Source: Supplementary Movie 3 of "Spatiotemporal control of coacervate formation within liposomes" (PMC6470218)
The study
The authors make coacervates, liquid droplets formed by phase separation of oppositely charged molecules, inside cell-sized liposomes and follow them by fluorescence microscopy. One system pairs positively charged poly-L-lysine (pLL) with negatively charged ATP.

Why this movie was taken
It is a cell-free bulk experiment without liposomes. FITC-labelled pLL and ATP were mixed in a PDMS-coated microfluidic chamber to form coacervates, which adhered to the coated surface. The chamber was flushed with CaCl2 solution to remove excess ATP, then apyrase (75 units/mL, an enzyme that degrades ATP) was flowed in with no added ATP. Single greyscale panel, wide-field fluorescence; brightness reports FITC-pLL. The printed clock runs from 0.0 to 2.0 min; scale bar 20 µm. The exact moment apyrase arrives relative to 0.0 min is not stated.

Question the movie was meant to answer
How do pre-formed pLL/ATP coacervates behave over time when exposed to apyrase without a supply of ATP?

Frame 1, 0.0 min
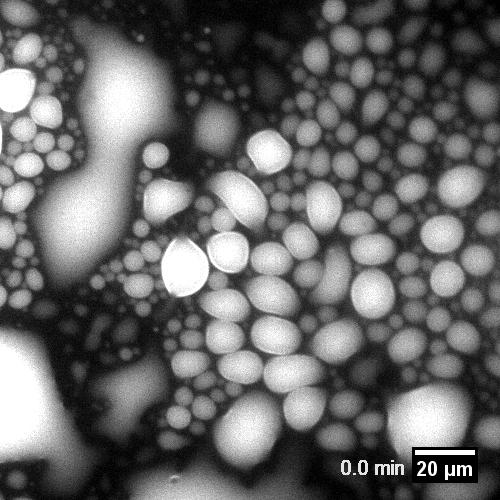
These coacervates are membraneless droplets held together by many weak, reversible ionic bonds: each ATP, carrying three to four negative charges, bridges lysine side chains on different pLL chains. Apyrase strips ATP's terminal phosphates, leaving ADP, then AMP plus free phosphate, which are known to bridge polylysine far less well. Calcium in the flush is a cofactor for apyrase. Because excess ATP has been washed out and none is supplied, the experiment asks whether the droplets survive once their own anion is consumed, and whether they fail from the surface or from within.

At this point the condensed phase is intact. FITC-pLL is concentrated in droplets from a few to over 20 µm across, against a dark dilute phase, and their interiors are largely even, with no clear vacuoles. Smooth, rounded outlines fit a liquid with surface tension, while the oval and pointed droplets, crowded yet unmerged, are probably pinned where they wet the PDMS. Large blurred masses look like thicker coacervate pools out of focus; in wide-field, thickness raises brightness, so brighter droplets need not be richer in pLL. A few droplets have brighter rims, which could be optical or early surface change. Whether apyrase has already arrived cannot be told.

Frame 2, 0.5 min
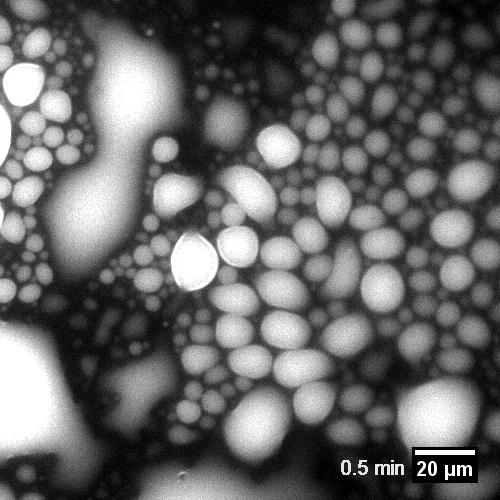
Most coacervates hold together over this half minute: droplets keep their sizes, outlines and even FITC-pLL interiors, with no vacuoles, no fusion and no brightening of the dilute phase that would signal released pLL. The whole population shifts by about 4 µm as one, each droplet keeping its neighbours, so this is movement of the chamber or stage rather than droplets sliding, and it fits their being stuck to the PDMS.

The population is no longer quite uniform, however. Far-left droplets are as bright as before, whereas those on the right have dimmed by about 6 to 12%, most at the lower right. This is probably the first pLL loss, although the shift through slightly uneven illumination could contribute. Elsewhere enough anion still bridges the pLL chains: either apyrase has not yet arrived in quantity, or the ATP stored in the dense phase still exceeds the level needed to stay condensed; these frames cannot separate the two. The bright rims seen earlier have softened in several droplets without any loss of size, which makes a slight focus change more likely than an early surface reaction.

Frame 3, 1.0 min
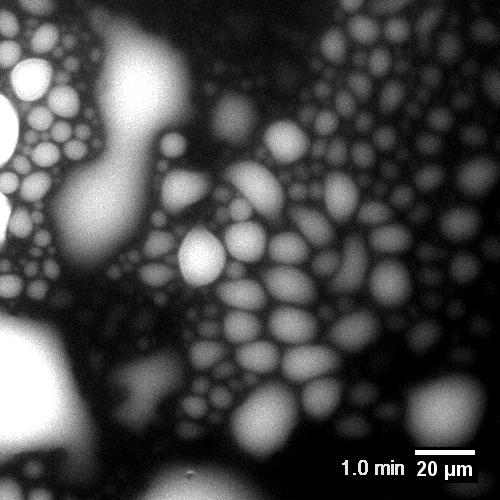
Dissolution is now obvious and directional. Toward the right and lower right, droplets have lost about half to three quarters of their FITC-pLL signal, and the smallest are nearly gone, while those at the far left keep their size and have dimmed by only about 15%. Such a gradient probably marks apyrase arriving from the right or lower right; bleaching should not be so one-sided, though uneven illumination could add to it.

As ATP is cut, pLL chains lose their bridges and can escape. Small droplets fade most, as expected from their higher surface-to-volume ratio and smaller ATP store. Fading droplets dim more than they narrow and show no vacuoles, so they are probably thinning or losing density while still attached to the PDMS. The gaps between them darken rather than brighten. Much of the earlier light there may have been glow from thick droplets, so this shows only that released pLL does not build up visibly; it is probably diluted or carried off by flow.

Near the centre, two small neighbours appear to have fused into one oval droplet, so the dense phase there is still liquid.

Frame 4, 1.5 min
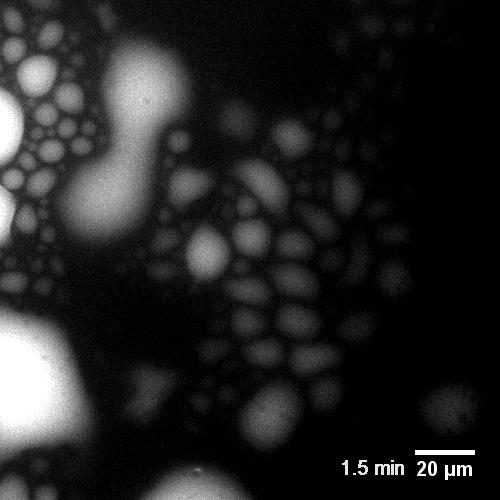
Dissolution has swept leftward through most of the population. Droplets on the right have almost vanished, the central cluster has lost much of its FITC-pLL signal, and the far-left droplets have fallen to about half but remain compact. This advance supports apyrase spreading in from the right, which fixed uneven illumination would not explain.

Without new ATP, bridges cut by the enzyme are not replaced, so pLL leaves the dense phase. Central droplets fade far more than they shrink, losing about 70% of their brightness but less than a fifth of their width, and stay pinned in place, as expected if they flatten or become less dense. The large pools outlast small droplets around them, but thin margins recede: the upper pool has lost its narrow tail, leaving a faint isolated remnant.

Tiny dark spots now mark the fading lower-right pool and a few other large bodies. They may be dilute vacuoles, suggesting some internal breakdown, but are too small to be sure. The gaps show no build-up of released pLL, although much of the dissolved area sits at the black limit of the display, so low levels would be invisible.

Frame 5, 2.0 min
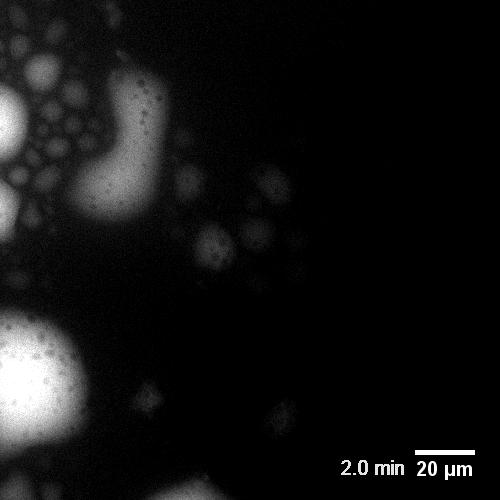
Dissolution is now nearly complete on the right and centre and is breaking down the large pools from both outside and inside. Most central droplets have vanished, the few survivors are faint and smaller, and the far-left droplets, spared until late, have fallen to roughly a fifth of their starting signal, so the front has continued leftward. Without fresh ATP, nothing visibly re-forms behind it.

The upper pool has lost much of its upper lobe, going from dumbbell to bent rod, while the lower-left pool has rounded off its angular edge. Surface tension therefore still shapes the dense phase as pLL leaves, with some edges no longer pinned.

The dark spots suspected earlier are now clear vacuole-like holes. They line the eroding upper arm of the upper pool and the upper and right margins of the lower-left pool, with a few elsewhere, and the brightest central survivor, about 13 µm across, has them too. In the lower-left pool the core is too bright to judge, so holes may be commoner inside than they look. Probably dilute phase is separating inside as ATP falls, with outflow slowed by the surrounding dense phase, as proposed for vacuoles in other decaying coacervates (PMC7560875); wide-field cannot exclude pockets at the PDMS. The biggest pools last longest, consistent with their larger ATP reserve.

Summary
These droplets are ionic condensates: ATP reversibly bridges pLL chains, and apyrase degrades ATP to AMP and phosphate, which bridge far less well. With no ATP supplied, lost bridges cannot be replaced. From 0.0 to 0.5 min the coacervates kept their sizes and even FITC-pLL interiors, but those on the right, especially the lower right, had already dimmed by about a tenth. By 1.0 min loss was obvious there, small droplets fading most, while one pair of central neighbours appeared to fuse, showing that the phase was still liquid. By 1.5 min loss had spread leftward: the right side was nearly empty, central droplets were faint but still in place, and tiny dark spots marked some larger bodies. By 2.0 min only faint remnants persisted centrally, the left droplets had fallen to about a fifth of their signal, and the large pools had rounded or lost lobes and held clear vacuole-like holes. The gaps showed no build-up of pLL up to then, so it probably diluted or washed away, though low levels would fall below the display's black limit. The spatial order suggests that apyrase arrived from the right or lower right, and the survival of large pools fits their greater ATP store.

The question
Pre-formed pLL/ATP coacervates exposed to apyrase without ATP supply dissolve, most of them within about a minute once loss begins, and no droplets visibly re-form. The movie answers this behaviour clearly: 0.0 and 0.5 min show largely intact droplets, 1.0 and 1.5 min show the spreading loss, and 2.0 min leaves mainly large pools and fading droplets at the left. The file's own clock runs on to 4.5 min, beyond the noted interval. The upper pool is full of holes at 2.5 min and gone by 3.0 min; the lower-left pool turns foam-like at 3.0 min, with a faint haze around it, and is gone by 4.0 min. Only small faint stuck specks and a trace of haze remain, so even the largest visible pools dissolve. The movie answers the cause only partly. ATP is not measured, apyrase arrival is not marked, and no enzyme-free wash is shown, so dilution by flow could contribute. A moving front argues against uniform bleaching, but not against wash-out.

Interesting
First, vacuole-like holes appear late, mainly in large bodies (1.5 and 2.0 min), clustering in the upper pool's eroding lobe, and they enlarge at 2.5 and 3.0 min. ATP loss may push the dense phase into internal phase separation faster than its components can escape; vacuoles also precede dissolution in peptide/RNA coacervates that run out of fuel (PMC7560875). I am confident in the holes, less in their being internal. Confocal stacks with labelled apyrase could test this.

Second, central droplets fade more than they narrow (1.0 to 1.5 min), losing about 70% of their brightness but less than a fifth of their width. They may flatten while pinned to PDMS, or swell and lose pLL density. I am fairly sure of the pattern, unsure of the cause. Confocal height and concentration measurements, on PDMS and on a non-wetting coating, would separate these.

Third, the dissolution front crosses the field at roughly 3 µm per second, estimated from when droplets lose half their signal. Larger droplets lag somewhat at a given place, but place matters more than size. The speed could reflect enzyme delivery, ATP hydrolysis or flow. I am confident that the front moves, but not about what limits it. Varying flow and enzyme dose, with heat-inactivated apyrase as control, would show which matters.

